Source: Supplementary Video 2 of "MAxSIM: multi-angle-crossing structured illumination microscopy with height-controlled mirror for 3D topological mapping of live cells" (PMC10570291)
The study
The authors build a light microscopy method that computes the height of fluorescent dye at each pixel from interference between light arriving at many angles and its reflection from a mirror held above the cells. They test it on fixed and live cells.

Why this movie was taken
To try membrane mapping and single-molecule tracking together. It is a 3D reconstruction, not raw fluorescence, of the basal surface of a live SKBR3 cell (human breast cancer line overexpressing HER2). The membrane was stained with WGA-Alexa 555; the blue scale gives height h, 12 to 30 µm. HER2 was labelled with Fab'-QD605 quantum dots; the red dots are presumably these, though no colour key is given. Both were excited at 560 nm. Lateral positions come from every frame (50 ms exposure, about 20 Hz); one height map needs 68 frames (about 3.3 s). All reconstructed heights are kept, including poor fits. The clock runs 0 to 24.05 s over 482 frames. Scale bar 5 µm.

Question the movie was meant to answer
What do the membrane surface and the labelled HER2 molecules each do over this period?

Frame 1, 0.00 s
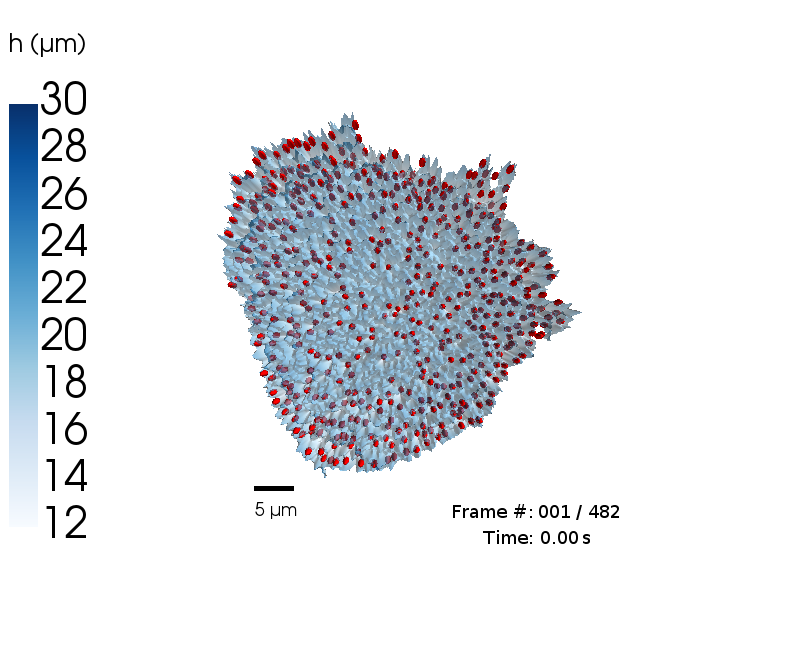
HER2 is a receptor tyrosine kinase with no known ligand of its own. Its extracellular domain stays open and ready to pair, so it signals by dimerizing with EGFR, HER3 or, when crowded, another HER2. SKBR3 cells carry far more HER2 than normal epithelium, and other work shows that it is internalized slowly and moves within the plasma membrane by diffusion, at about 0.2 µm²/s for a monomer, while a sizeable fraction is immobile even without treatment [PMC8217238]. The Fab'-quantum dots sample only part of this pool, while WGA binds sialic acid and N-acetylglucosamine on surface glycoproteins and so outlines the membrane. The experiment asks whether the receptors wander or stay confined, and whether the basal membrane moves beneath them.

At the start the cell is well spread, about 40 to 45 µm across. About 420 putative HER2 markers cover the whole basal surface, more crowded toward the periphery and the lateral protrusion than in the middle; their size is a drawn symbol, so clustering cannot be judged from it. The fine spikes along the margin, like the stretched markers there, all point away from the cell centre, so they are mostly tall height values seen in perspective rather than filopodia lying flat; only the broader protrusions and the notched corner are likely real outlines. Relief this jagged is too sharp for a bending-resistant membrane and probably includes poor fits. A single frame cannot show mobility.

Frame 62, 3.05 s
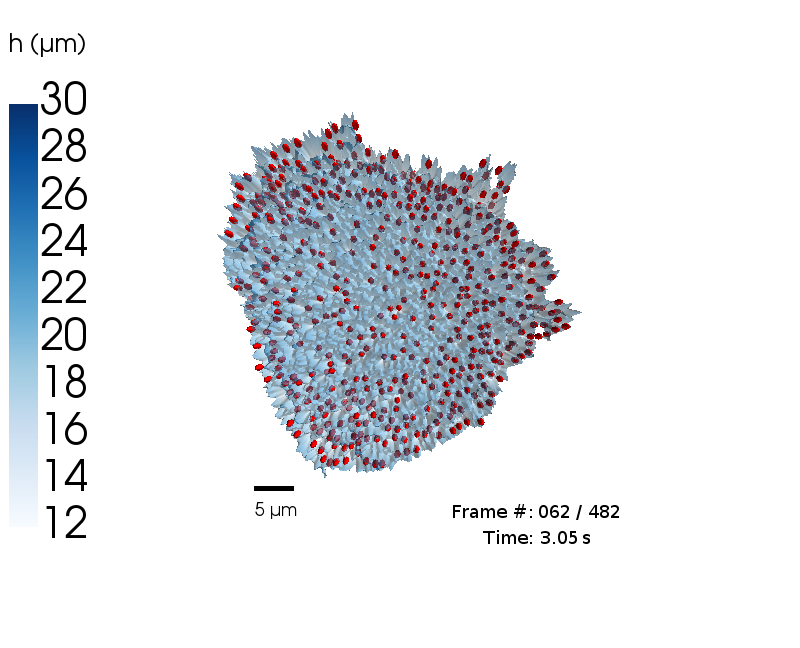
HER2 on the basal surface is rearranging within seconds, as expected of receptors diffusing in a fluid membrane, though not all of them are equally free. By 3.05 s most putative HER2 markers in the cell interior no longer match their starting pattern, and the arrangement already differs between moments half a second apart. A minority stay: several interior sites, including one near the cell centre, are marked within about half a micrometre in more than nine frames out of ten, and a pair at the tip of the upper protrusion is also marked most of the time. These may be receptors held by the cortex or in clusters, or dots stuck to the glass. With neighbours only 1 to 2 µm apart, individual identities are uncertain elsewhere, and quantum dot blinking could swap one spot for another, so displacements here do not give a diffusion rate.

The receptors remain spread over the whole surface, with no collective flow or gathering. The membrane's unchanged outline and relief say little yet, because one height map takes about 3.3 s, longer than this interval.

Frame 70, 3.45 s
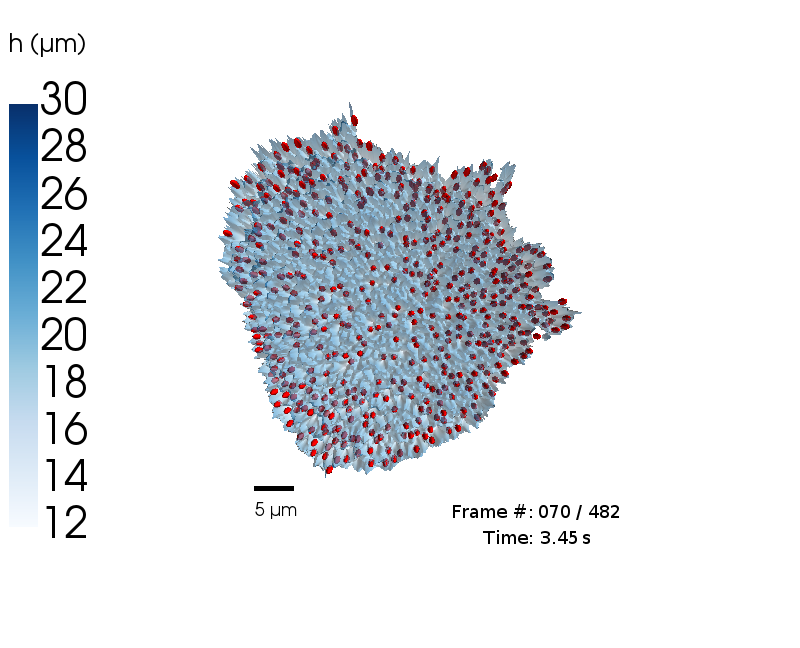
The mapped basal membrane now changes for the first time, most obviously at the margin. The upper protrusion ends in a longer, thinner spike, the neighbouring edge has partly filled in, and the cleft beside the lateral protrusion has changed shape. Actin-driven protrusion and retraction can reshape an edge over a few seconds, but two things argue against reading it that way. All of it appears in one step between 3.40 and 3.45 s, together with the whole interior relief, as a second height map would if it replaced the first. And the spikes point straight away from the cell centre, so a longer spike is a taller reconstructed height seen in perspective, probably a fit error, rather than membrane extended along the glass. The cell's footprint is preserved, so it is neither spreading nor retracting overall.

HER2 markers rearrange even between 50 ms frames. Membrane receptors typically diffuse only about 0.1 to 0.2 µm in that time, so blinking or missed detections probably contribute heavily, and the earlier note leaned too far toward diffusion. A substantial minority, roughly two fifths of interior markers beyond coincidence, including one near the cell centre, reappear in place from one frame to the next, consistent with slow or confined receptors.

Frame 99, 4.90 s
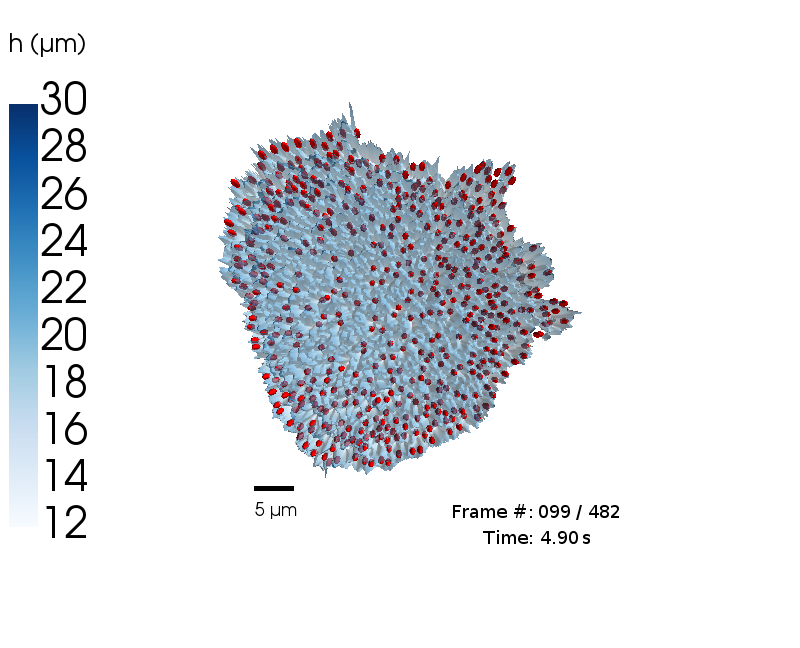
HER2 keeps rearranging across the basal surface, but a subset is held in place, both at the margin and inside. In the cleft at the base of the lateral protrusion, a putative HER2 marker is present within a fraction of a micrometre in every frame of this 1.45 s, and the site near the cell centre is equally constant, while most other interior markers lose any recognizable pattern. A single quantum dot normally blinks, so sites that never go dark probably hold several dots, as a receptor cluster, an endocytic structure or dots stuck to the glass would. A focal adhesion is a less likely trap, since HER2 is depleted at focal adhesions in SKBR3 cells [PMC7279600]. The tip of the upper protrusion usually carries a marker, but at times, including now, the nearest lies one to two micrometres back. The earlier idea of a steadily held pair there is therefore weaker; blinking of different dots would also explain it.

The receptors show no net flow or lasting gathering; local crowding rises and falls. The membrane's outline and spikes are unchanged, supporting the view that one height map is being reused, so this does not show that the membrane is still.

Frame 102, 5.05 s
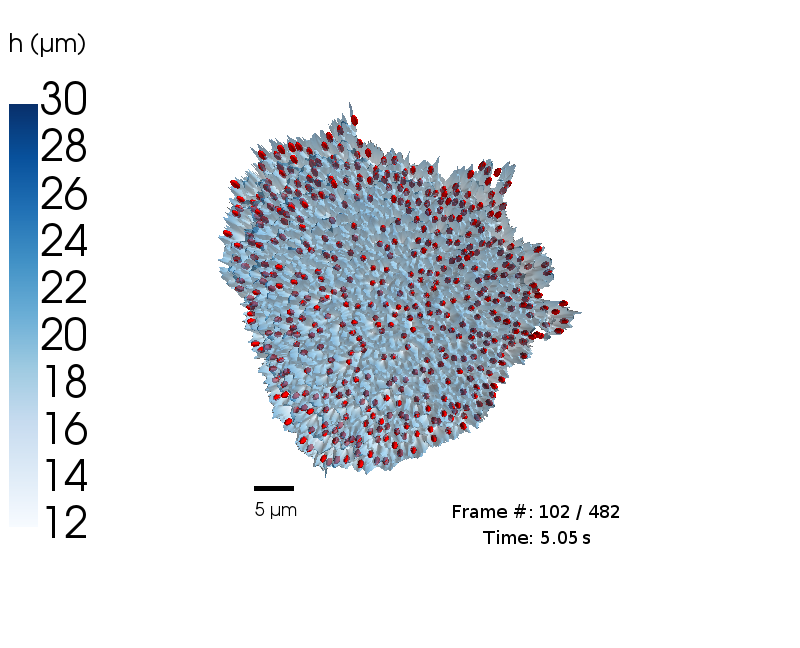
HER2 at the upper protrusion is being detected at two alternating places, rather than seen to move between them. A putative HER2 marker sits one to two micrometres behind the tip at 4.95 s; 50 ms later that place is empty and one is near the tip, remaining there at 5.05 s. Taken at face value this step is far too fast for a receptor, but the separation lies along a spike that is mostly height seen in perspective, so it cannot be turned into a diffusion coefficient. It is more likely that one quantum dot went dark or undetected while another appeared, or that two overlapping dots are resolved as one, so the tip is probably an intermittently seen site.

The marker in the cleft beside the lateral protrusion stays in place, now joined by a second within about a micrometre. The neighbour could be another receptor at a shared trapping site, another stuck dot, or a split localization; it does not establish dimerization. Elsewhere local crowding shifts without net flow, and the membrane relief is unchanged, as expected within one height map.

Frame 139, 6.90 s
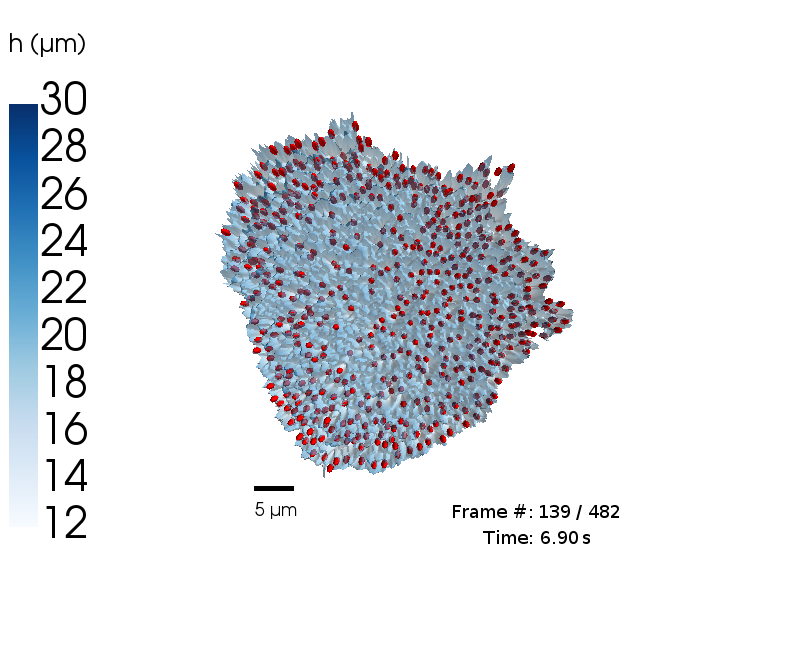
The mapped cell edge reverses part of its earlier change while the overall footprint holds. The upper protrusion loses about a micrometre of its thin spike and ends more bluntly, the lateral protrusion is also slightly shorter, its basal cleft changes shape, and a notch deepens at the neighbouring corner. Local actin turnover could produce such back-and-forth fluctuations without net migration. However, all of it, with the whole interior relief, changes in a single 50 ms step between 6.85 and 6.90 s, exactly 3.45 s after the previous step, so this is a third height map. The fine spikes are heights projected away from the cell centre, and shrinking back to the first map's size is what scatter in the fit would give; they are poor evidence for filopodia.

HER2 shows no net flow or lasting gathering, and many interior patterns keep being lost. The upper tip carries a putative marker at most moments, even after the spike shortens, supporting a recurrently seen site. The cleft site still has a marker within about half a micrometre although the mapped edge has changed, and the site near the cell centre also survives the new map. This fits held receptors or dots stuck to glass, without separating them.

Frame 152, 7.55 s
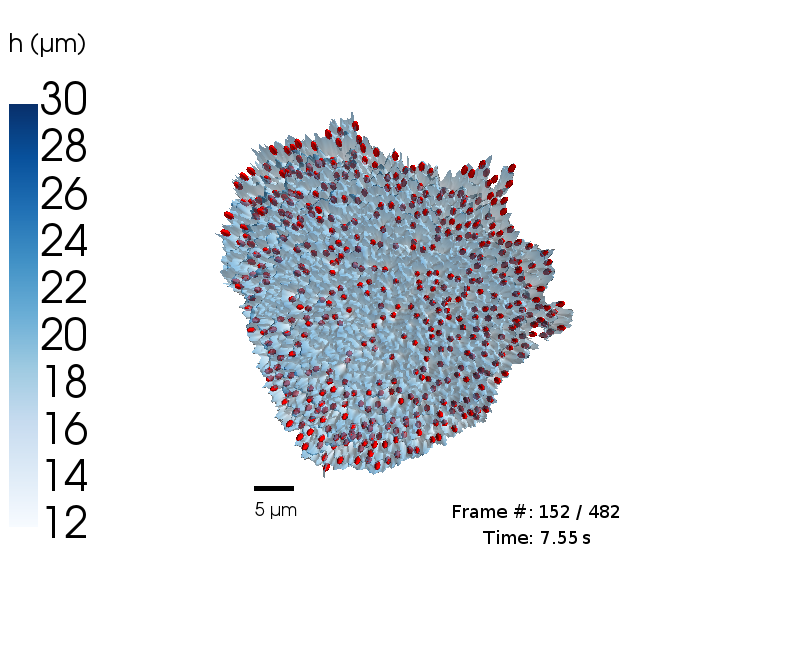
HER2 keeps its large-scale distribution even though most individual sites on the basal surface keep turning over. Putative HER2 markers stay denser in the half of the cell bearing the lateral protrusion and along much of the margin, about 0.37 per µm² in the interior on that side against 0.27 on the opposite side. Random receptor motion and dot blinking could both produce the turnover, but neither would create the unevenness. That may reflect real differences in receptor density, since HER2 is enriched in actin-rich ruffles of SKBR3 cells [PMC7344305], poorer access of bulky quantum dots beneath the adhered cell centre, or uneven detection. Access is a real concern: in another SKBR3 study, dots bound from outside did not report HER2 at the cell-glass interface, and dots on the intracellular side did [PMC7279600].

The cleft site at the base of the lateral protrusion is still occupied at 7.55 s, as are several interior sites including the one near the cell centre, extending their apparent immobility without separating held receptors from dots on the glass. At the tip of the notched corner, a marker comes and goes, another intermittently detected site.

The membrane outline and relief are unchanged, as expected within one height map, so they add nothing about membrane motion.

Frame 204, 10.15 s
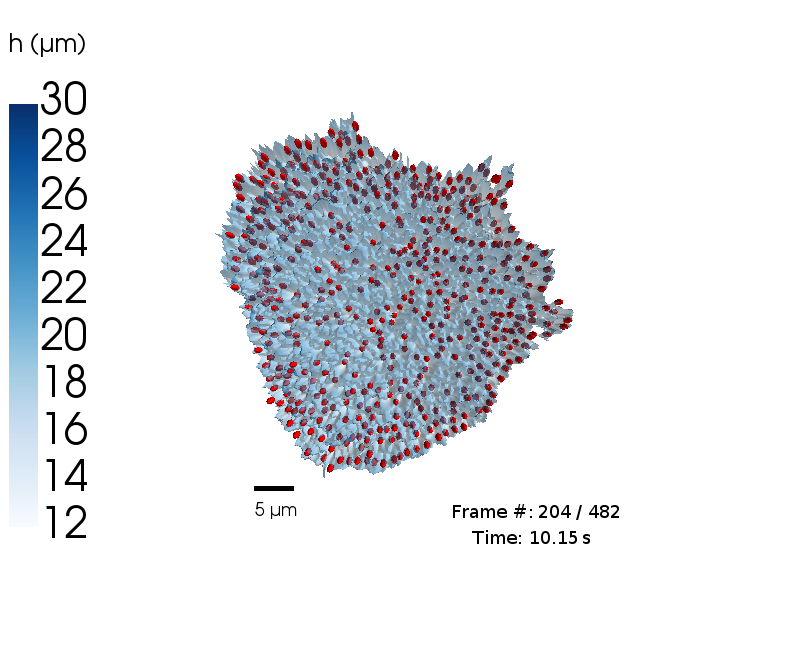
HER2 keeps turning over across the basal surface without changing its overall distribution. Putative HER2 markers remain denser toward the lateral protrusion and along much of the margin, and no region steadily gains or loses them, so flow, gathering or bulk internalization is not evident. Over 2.6 s, a receptor diffusing at about 0.1 µm²/s would typically move about 1 µm. That is close to the marker spacing, so real diffusion alone could erase the freely moving part of the interior pattern over this interval, alongside blinking.

Against that, the cleft site and several interior sites, including the one near the cell centre, are again marked within roughly half a micrometre of their earlier positions in nearly every frame. Immobile dots, or repeated detection at fixed sites, explain this better than free diffusion. The notched corner's tip behaves differently: it flickers on the unchanged map, bare at 9.30 s, marked at 9.50 s and bare again at 9.70 and 10.15 s, while a second site about 2 µm behind it stays marked more steadily. That is the pattern of blinking or missed detection at a fixed place, not of a receptor leaving.

The membrane relief is unchanged, consistent with the third map still being reused.

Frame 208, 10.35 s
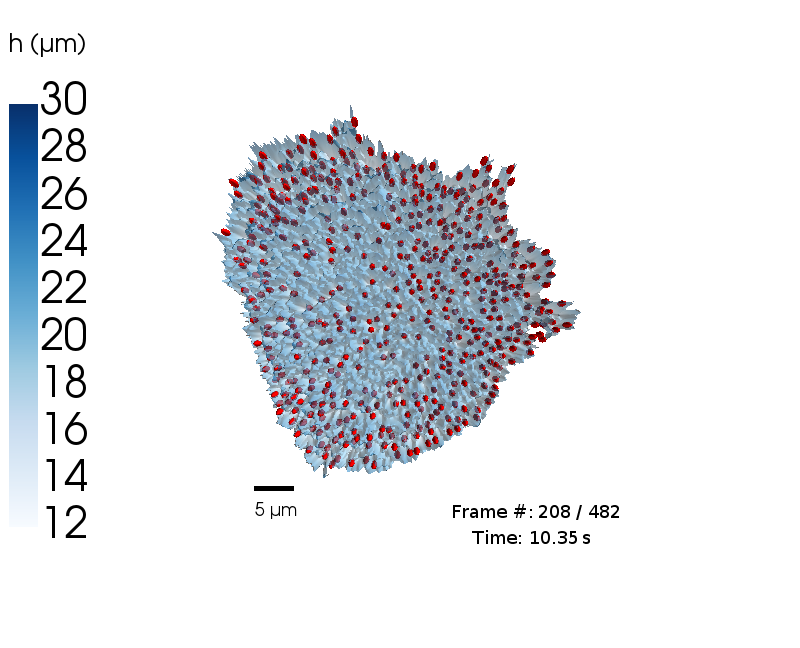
The mapped edge reverses again while the cell's footprint holds: the upper protrusion's spike and the lateral protrusion each reach nearly a micrometre farther, a spike sharpens on the opposite margin, and the lateral cleft changes shape. Everything, interior relief included, changes together between 10.30 and 10.35 s, as expected from a fourth height map 3.45 s after the third. Filopodia can extend and retract, but these extensions all run straight away from the cell centre at separate sites, so they report taller reconstructed heights in perspective and cannot be read as growth along the glass. Lengthening here after shortening in the previous map looks like scatter in the height fit, although real height fluctuation remains possible.

HER2 markers keep rearranging between frames before and through this step, so their turnover is not caused by map replacement. The notched corner's tip is marked again at 10.25 s and at 10.35 s, in keeping with an intermittently detected dot, though another receptor could have arrived. Markers remain in the lateral cleft, which is occupied in essentially every frame through the change of map.

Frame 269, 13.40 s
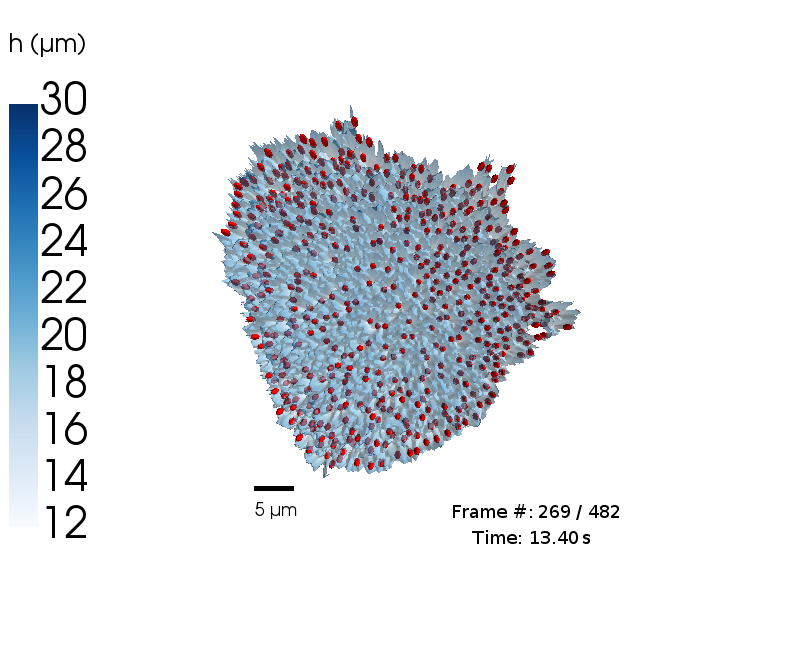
HER2 now looks split between positions that keep turning over and scattered sites that are marked again and again, and the latter lie inside the cell as well as at its margin. At the margin, putative HER2 markers occupy nearly the same places at both ends of this 3 s interval at the tip of the upper protrusion, on the spike of the opposite margin, in the lateral cleft, and as a pair on the notched corner. The corner's outermost site is unmarked around 11.9 s, then marked again. Inside, the site near the cell centre and several others are marked in nearly all frames. Repeated return to one spot fits a dot on a held receptor better than new receptors arriving by chance. A cortical fence, a receptor cluster or a coated pit could hold HER2; a focal adhesion is less likely, as HER2 is depleted there in SKBR3 cells [PMC7279600]. Dots stuck to the glass would look similar.

The remaining interior patterns are lost as before, and the overall distribution holds, so there is still no sign of collective flow or gathering. The membrane relief is unchanged, as expected while the fourth height map is reused, and does not show that the membrane is still.

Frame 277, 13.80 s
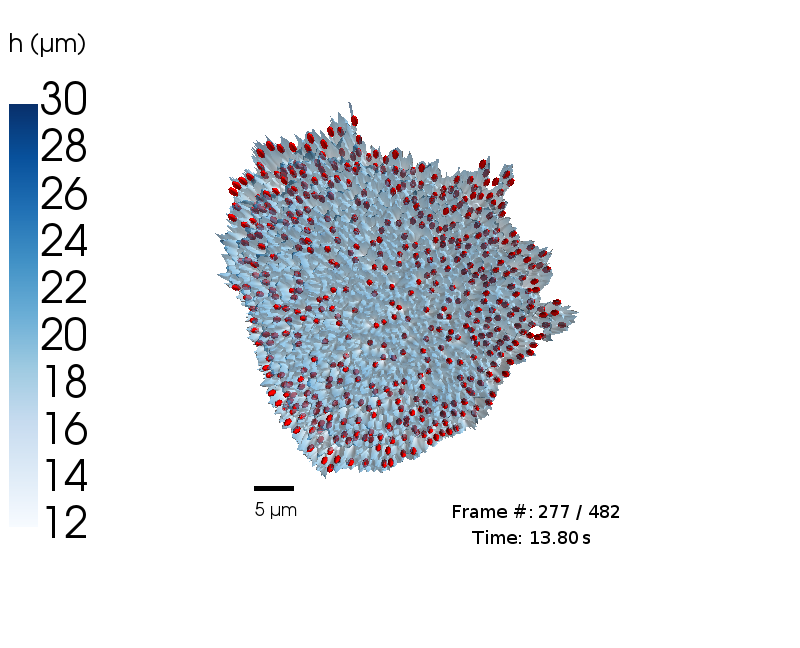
The mapped basal membrane is locally reshaped again, but the changes no longer all go one way. The upper protrusion keeps its spike, even slightly longer, while the notched corner's outer tip is a little shorter, the spike on the opposite margin changes shape, and the lateral protrusion narrows at its base. The interior relief also changes between 13.75 and 13.80 s, as expected from a fifth height map. Mixed local changes could be real height fluctuation, but independent fit errors would look the same. The upper spike's survival across two maps shows that a tall height was fitted there twice; since the spike is height projected outward, that does not make it a filopodium.

HER2 shows no net flow or gathering. Putative markers remain at the upper tip, in the cleft and on the notched corner, where the outermost one is now drawn about 0.7 µm nearer the cell centre, following the lower tip: it moved with the map rather than disappearing. The site on the opposite spike, marked at 13.75 s, is unmarked at 13.80 s, which a missed detection or blink explains more simply than a receptor leaving.

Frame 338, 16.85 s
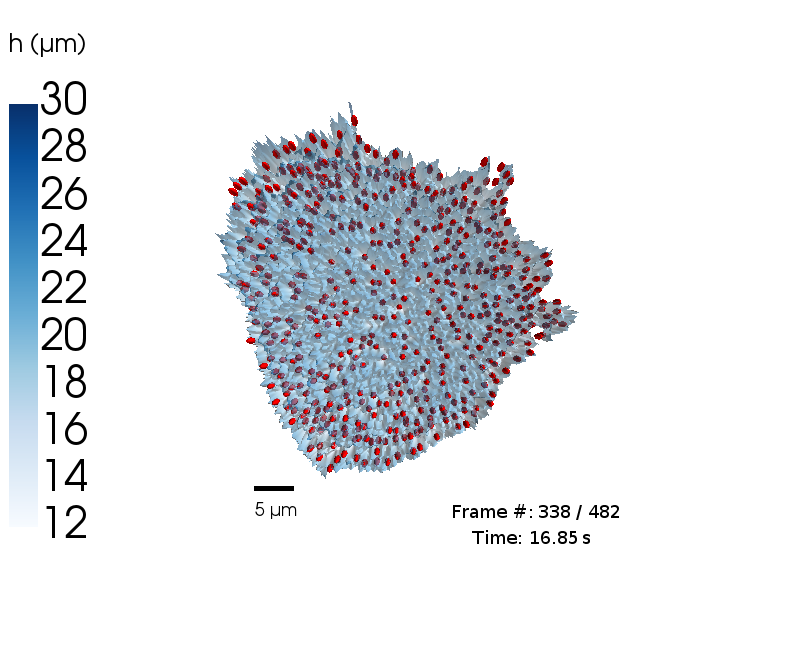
HER2 detection at the margin is still intermittent, while its overall distribution holds. At the upper protrusion, the tip marker alternates every few frames with one lying one to two micrometres back: the tip is bare at 14.30, 14.60 and 14.80 s, marked at 14.40, 15.00, 15.10 and 15.20 s, bare at 15.30 s and marked again from time to time afterwards. The notched corner's outermost site flickers in the same way, marked in about half of the frames. Because this happens on one unchanged membrane map, permanent failure to place a dot there is ruled out, and blinking or missed detection between two close sites is favoured over receptor exchange.

Coincidence deserves weight: with roughly one marker per 3 µm², an unrelated one lies within half a micrometre about a quarter of the time. The lateral cleft, marked in every frame of this map, and several interior sites marked in more than nine frames out of ten are far above that, so they are the strong candidates for fixed sites, as held receptors or stuck dots. The rest of the interior shows no net flow or gathering, and the reused fifth map says nothing new about membrane motion.

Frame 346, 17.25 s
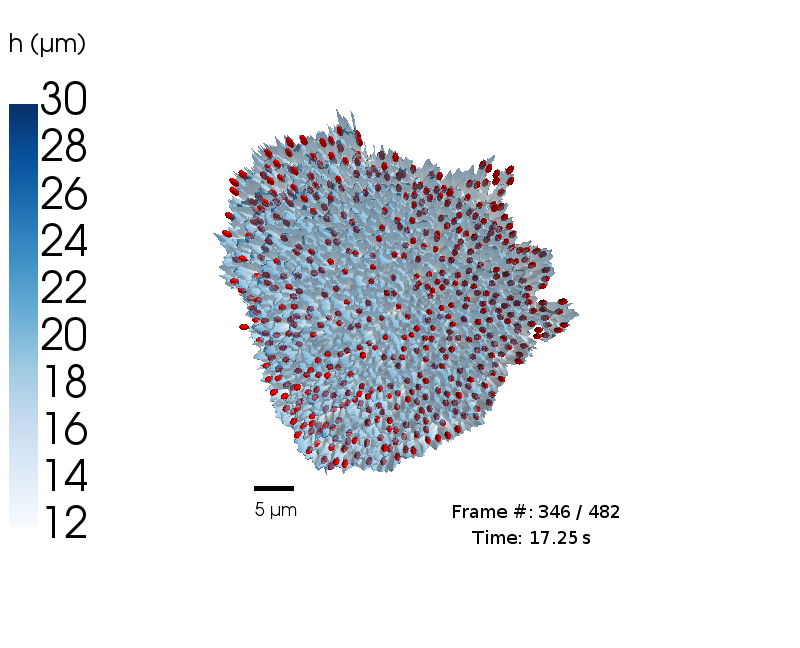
The mapped edge changes again between 17.20 and 17.25 s, and the cell still neither spreads nor retracts overall. The upper protrusion's long spike gives way to two shorter ones, half a micrometre to a micrometre lower, and the outer tip of the notched corner is slightly shorter. Retracting filopodia could look like this, but the step coincides with the sixth height map, 3.45 s after the fifth, and the spikes are projected heights, so lower fitted heights at these places explain it.

Putative HER2 markers remain at the corner, and another lies outside the opposite margin, where one also appeared briefly at 14.80 and 14.95 s. A receptor cannot sit beyond its membrane, so either the marker is drawn at a height that projects past the edge, the map misses thin membrane there, the dot is stuck to glass, or the detection is false. Edge retraction on this map is thus doubtful. The lateral cleft is again marked, by a close pair, while the upper tip is bare, which fits intermittent detection. Turnover elsewhere continues without net flow, and the site near the cell centre stays marked through the new map.

